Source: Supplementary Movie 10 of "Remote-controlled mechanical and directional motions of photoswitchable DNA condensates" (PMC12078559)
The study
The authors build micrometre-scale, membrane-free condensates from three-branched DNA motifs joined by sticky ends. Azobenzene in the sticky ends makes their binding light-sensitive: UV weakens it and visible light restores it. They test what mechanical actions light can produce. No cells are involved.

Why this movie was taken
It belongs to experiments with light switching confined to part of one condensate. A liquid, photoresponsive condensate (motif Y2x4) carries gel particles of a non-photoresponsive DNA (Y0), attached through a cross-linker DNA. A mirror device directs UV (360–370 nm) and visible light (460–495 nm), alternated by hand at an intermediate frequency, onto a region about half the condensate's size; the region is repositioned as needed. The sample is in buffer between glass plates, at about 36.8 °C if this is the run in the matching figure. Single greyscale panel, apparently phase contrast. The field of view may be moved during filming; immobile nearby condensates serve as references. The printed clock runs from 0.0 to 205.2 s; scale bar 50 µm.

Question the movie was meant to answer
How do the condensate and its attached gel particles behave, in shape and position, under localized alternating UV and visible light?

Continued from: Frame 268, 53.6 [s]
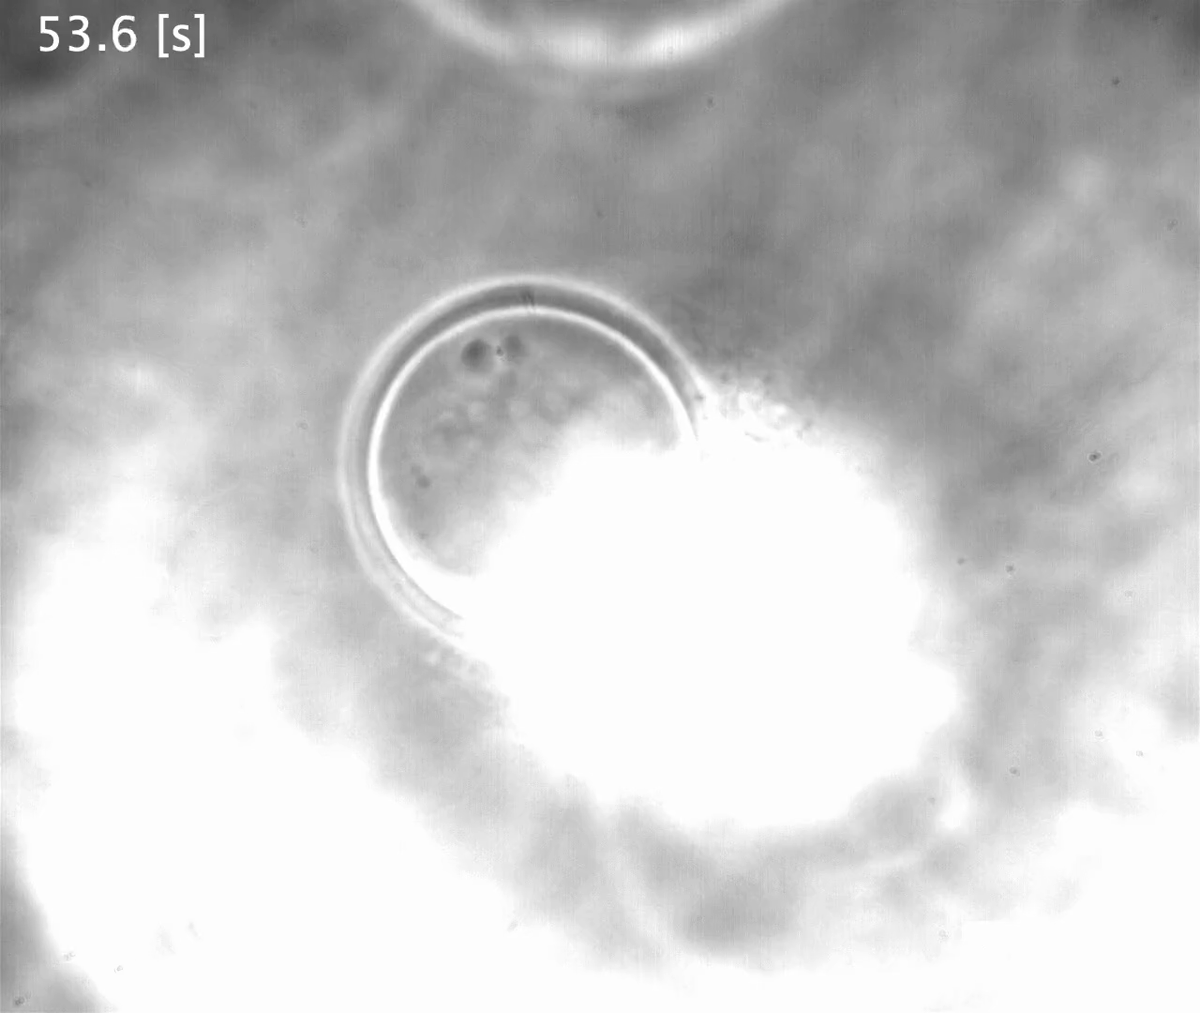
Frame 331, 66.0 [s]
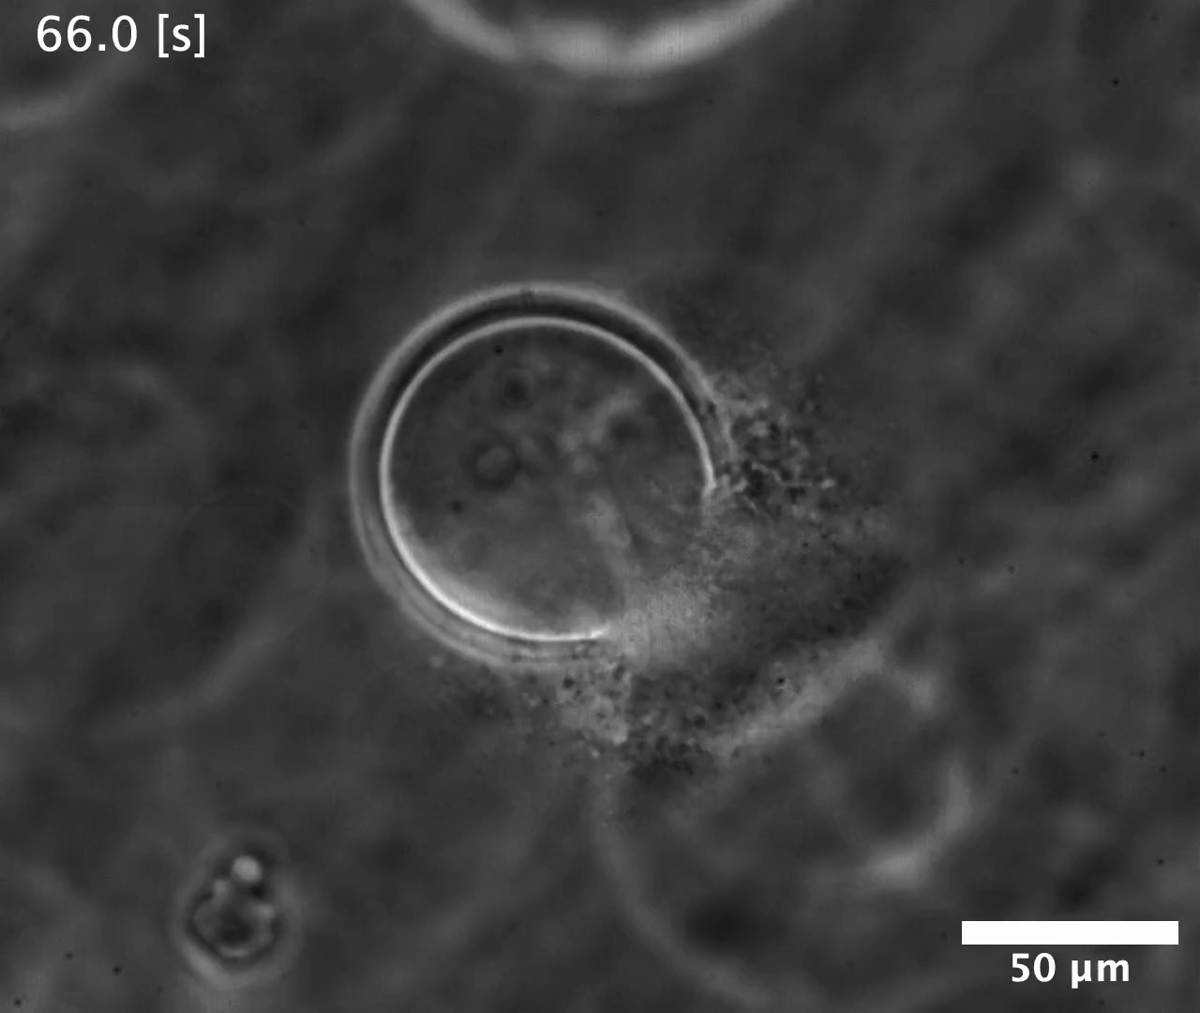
The droplet works as a leaky ratchet in this interval: recondensation pulls it forward and the open phase gives most of that back. After the bright exposure the rim advances about 4 µm toward the switched region by 57.6 s, while granular material almost closes the outline, and it holds through 59.6 s. A faint local glow from about 59.2 to 61.0 s marks the likely UV pulse, and the gap reopens and clears to haze by 61.6 s. By 64.0 s the intact rim has slipped back about 4 µm, roughly half of it after the glow has gone. This is a larger recoil than last cycle. A new bright exposure, probably visible light, then recovers 3–4 µm by 66.0 s, with grains refilling the gap.

The round bodies over the interior, probably the gel particles out of focus though buffer-filled vacuoles are possible, barely follow the slip. They keep the arrangement of the dark gel bodies seen before a focus change near 54 to 55 s. In the last two seconds the largest moves inward about 7 µm, outpacing the rim. Liquid inside or along the surface therefore probably flows toward the rebinding patch, rather than the droplet moving as one rigid piece.

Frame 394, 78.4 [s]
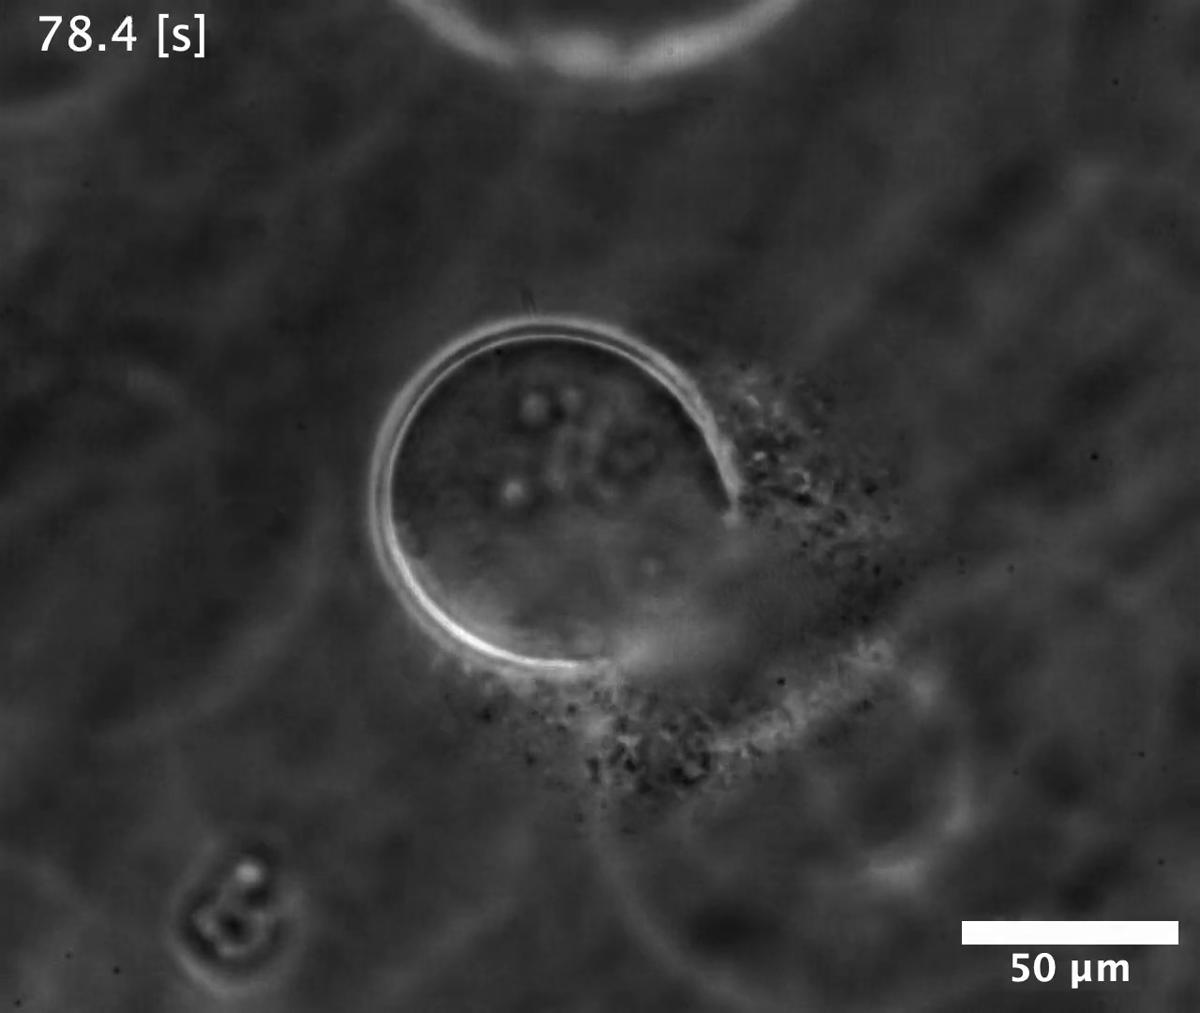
The droplet takes another forward step while its network recondenses, and this time it keeps the ground as the patch dissolves. Fresh grains nearly close the outline by 68.0 s, and the intact liquid moves about 5 µm toward the switched region by 72.4 s, then holds through 76.4 s with the streaky patch still in place. This burst-then-stall matches the earlier one and fits rebinding sticky ends that pull briefly before the network relaxes or binding finishes.

By 78.4 s, probably under UV, the patch is haze and one cut end straightens, with no recoil yet. Slippage therefore varies between cycles, and a later slip is still possible.

The round bodies advance about 6–8 µm and stall along with the rim, so the cargo travels with the liquid and perhaps a little further. They turn from dark- to bright-centred while the rim's double contour narrows, which could mean a change in height, but the separate aggregate also looks altered, so refocusing probably contributes. Granular remnants persist outside the gap, where UV probably does not reach.

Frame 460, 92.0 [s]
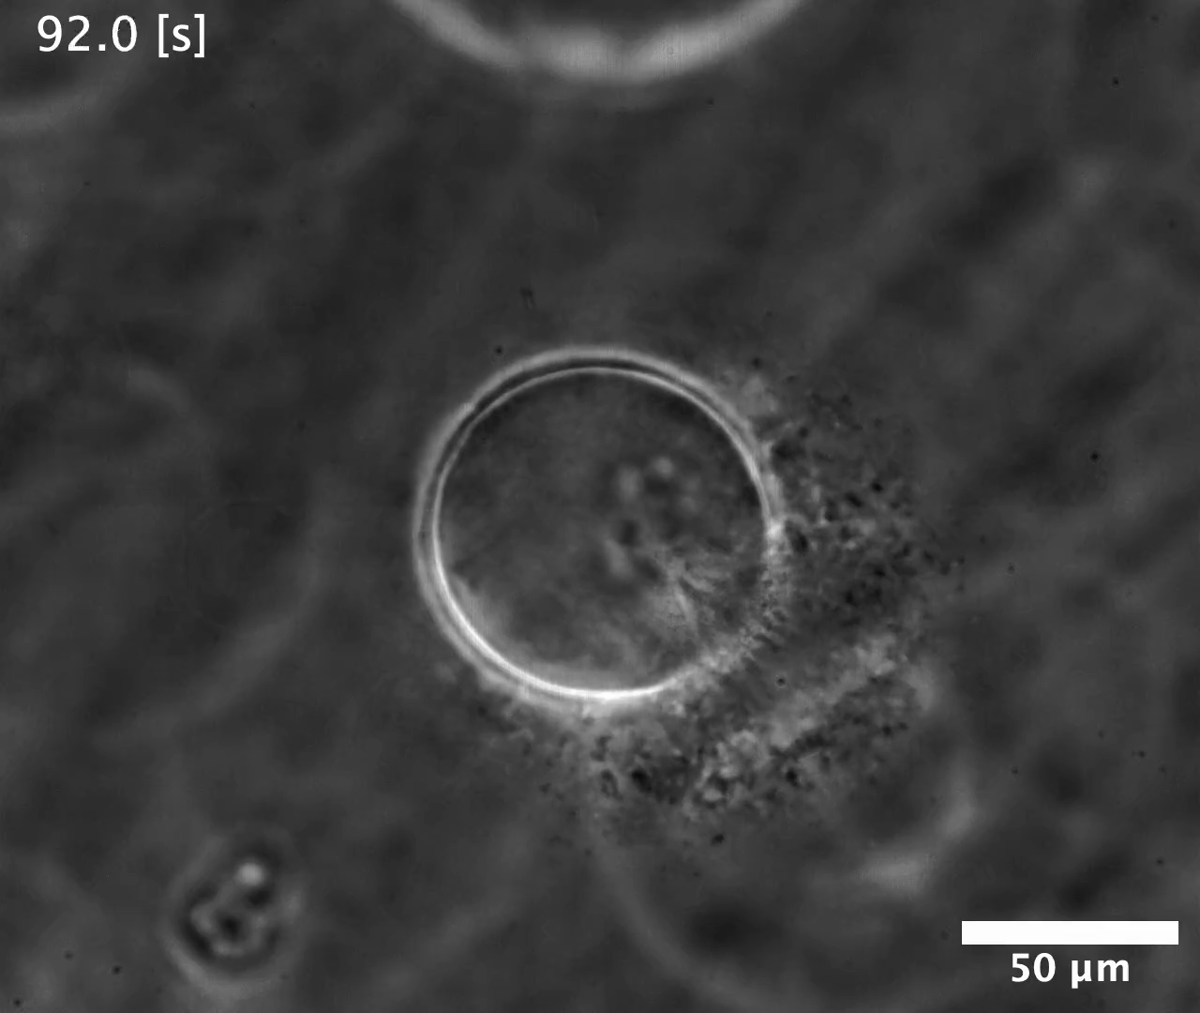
The droplet makes its largest advance so far, and its liquid flows toward the switched side faster than the outline moves. The likely UV glow ended at about 78.2 s, but the gap keeps widening and the rim slips back about 2 µm by 82.4 s, so the recoil left open last time did come, only late. A round body stays visible within the dissolved gap throughout, as expected of gel that UV does not dissolve. After a bright exposure, probably visible light, the intact rim advances about 13 to 14 µm between 83.2 and 92.0 s at a nearly steady pace. The burst-then-stall pattern is therefore not fixed. Another, weaker bright exposure at 89.6 s may have prolonged sticky-end rebinding.

The round bodies, probably gel particles, do not slip back. They start forward by 84.0 s and the two clearest travel about 24 µm, nearly twice as far as the rim. This supports flow carrying the cargo, perhaps toward higher interfacial tension where trans bonds re-form, though a contracting network could also draw liquid in. Streaks fanning inward from the granular patch, which nearly closes the outline, fit either.

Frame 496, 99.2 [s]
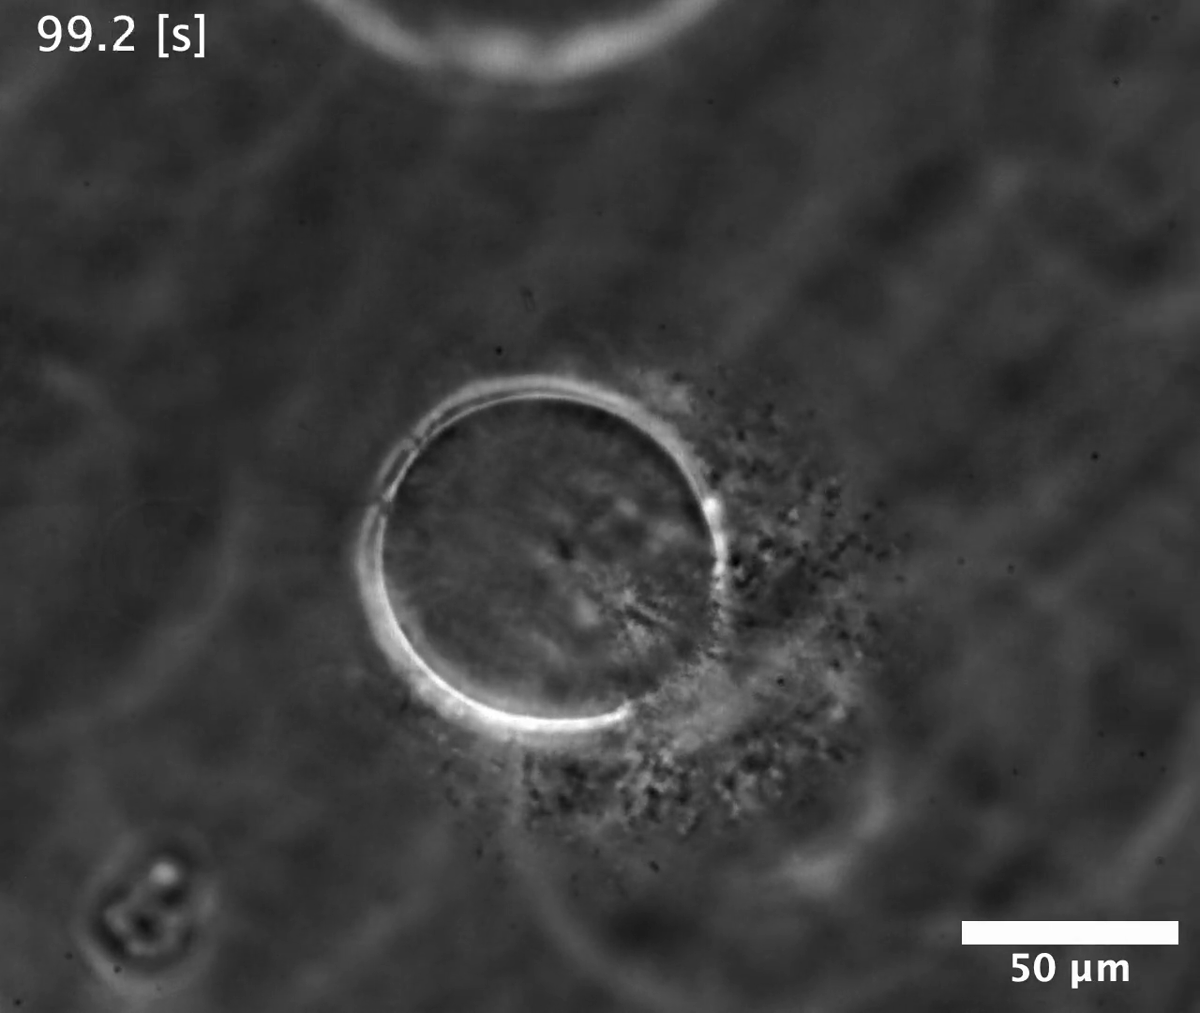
The droplet keeps advancing although neither UV nor visible light now appears to be switched on it. Measured against the separate aggregate, because the field is shifted from about 96 s, the intact rim moves about 9 µm further toward the switched region. More than half of this comes by 95.2 s, then it continues more slowly.

From 95.2 s the grains bridging one cut end give way to smooth haze, and that end stands free with a slight hook. None of the faint local glow that accompanied earlier dissolution is seen, so UV is unlikely; the moving droplet may have drawn that end away from the grains, or a focus change may hide the bridge. Momentum cannot explain the continued motion at this scale, so leftover network tension or interfacial flow probably sustains it. The droplet can therefore travel for many seconds after rebinding was triggered.

The round bodies, probably gel particles, travel roughly 13–18 µm and close in on the fan of streaks, again outpacing the rim, which supports internal or surface flow. Small breaks appear in the trailing rim. They need not be gel: a cargo-free droplet filmed by the same team develops a similarly notched trailing rim, so grains or a roughened Y2x4 surface are as likely.

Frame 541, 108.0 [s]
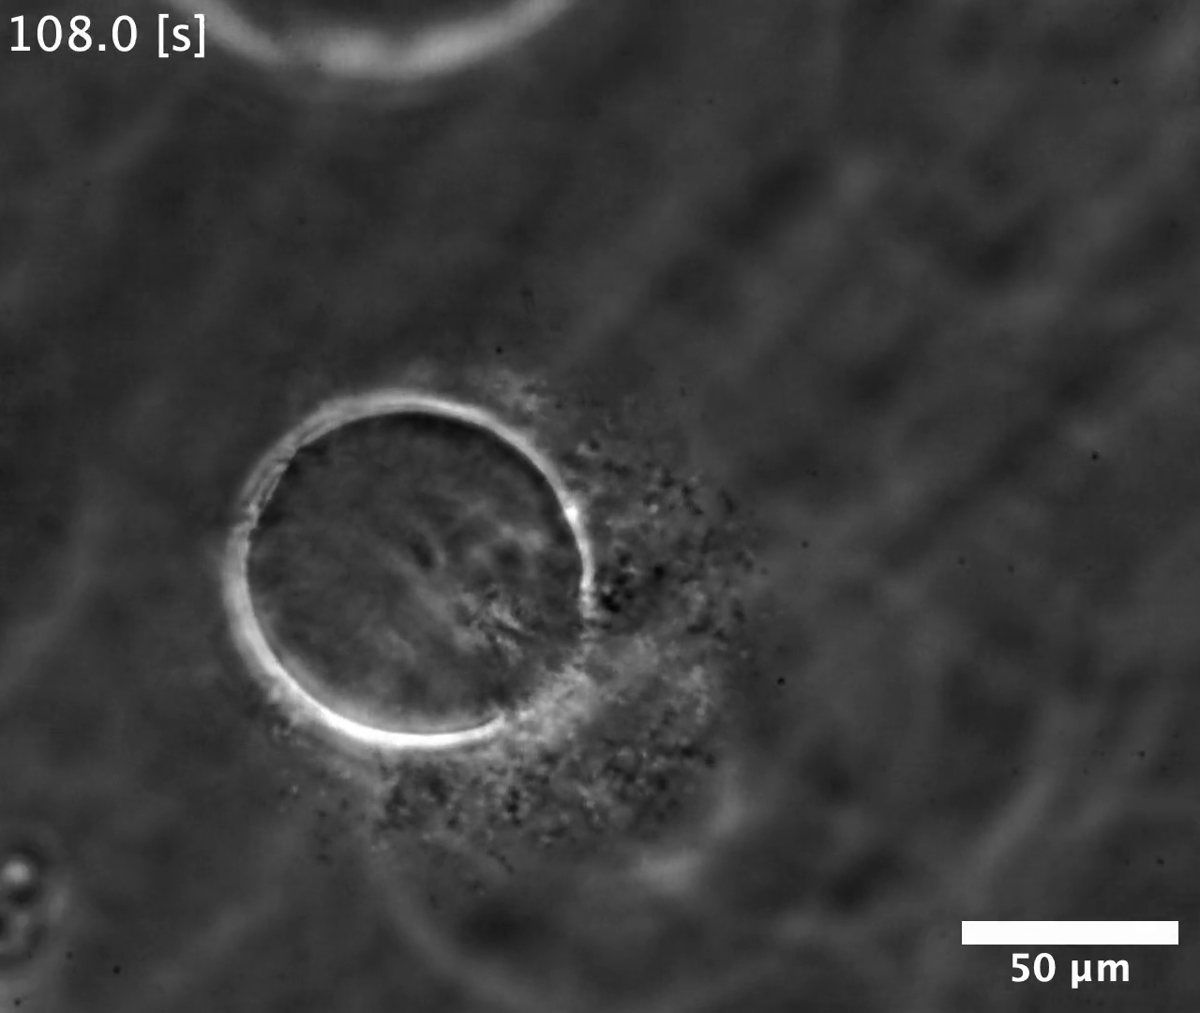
The droplet coasts to a slow creep and its internal flow nearly stops, suggesting the pull from the recondensed network is running down. Measured against the separate aggregate, because the field is moved again, the intact liquid advances only about 4–5 µm toward the switched region, with no visible bright exposure. The round bodies over the interior move just 1–2 µm and no longer outpace the rim. Internal flow has probably died away while the outline slowly relaxes or catches up.

The fan of grains persists to 108.0 s and no UV glow appears, whereas each earlier glow cleared the grains within seconds, so the sticky ends are probably being left alone. By 104.8–108.0 s fine granular material lies against the free cut end and partly bridges the gap, as if motifs are still rebinding.

Small dark notches line up along the trailing rim. They could be gel, but grains or a roughened Y2x4 rim are equally possible, since a cargo-free droplet shows them too.

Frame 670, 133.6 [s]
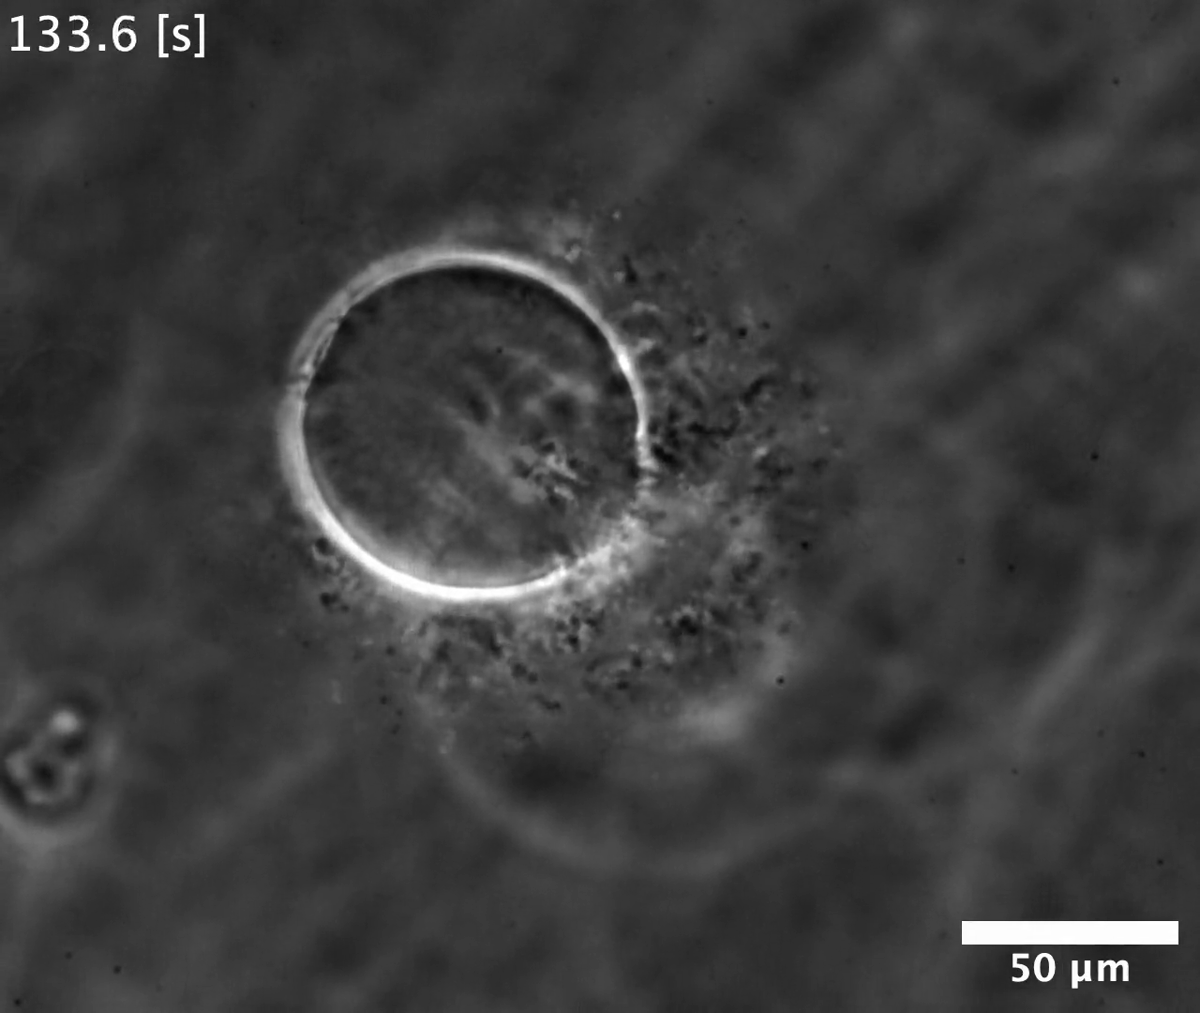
The system is mostly resting and healing. Across these 25 s the grain network is never cleared, no bright exposure appears and no UV glow is seen, so the switched region is not being driven and the sticky ends probably stay bound. Measured against the separate aggregate, because the field is moved repeatedly, the intact liquid creeps less than 2 µm further toward the granular patch. The round bodies and fan of streaks keep their places inside it, supporting the view that internal flow has run down.

Without UV, the recondensed material matures only slightly. Along the lower cut end the boundary becomes more continuous, so grains there are probably fusing into the liquid, though the repair is still rough. The grains around the droplet look a little more clumped, but their size does not change clearly, so any merging is slow. Many bonds per grain probably keep them from relaxing like a fresh liquid.

The notched stretch of trailing rim keeps its place on the droplet through every field shift, so it is part of the droplet rather than a focus effect; whether it is gel or stranded Y2x4 cannot be told.

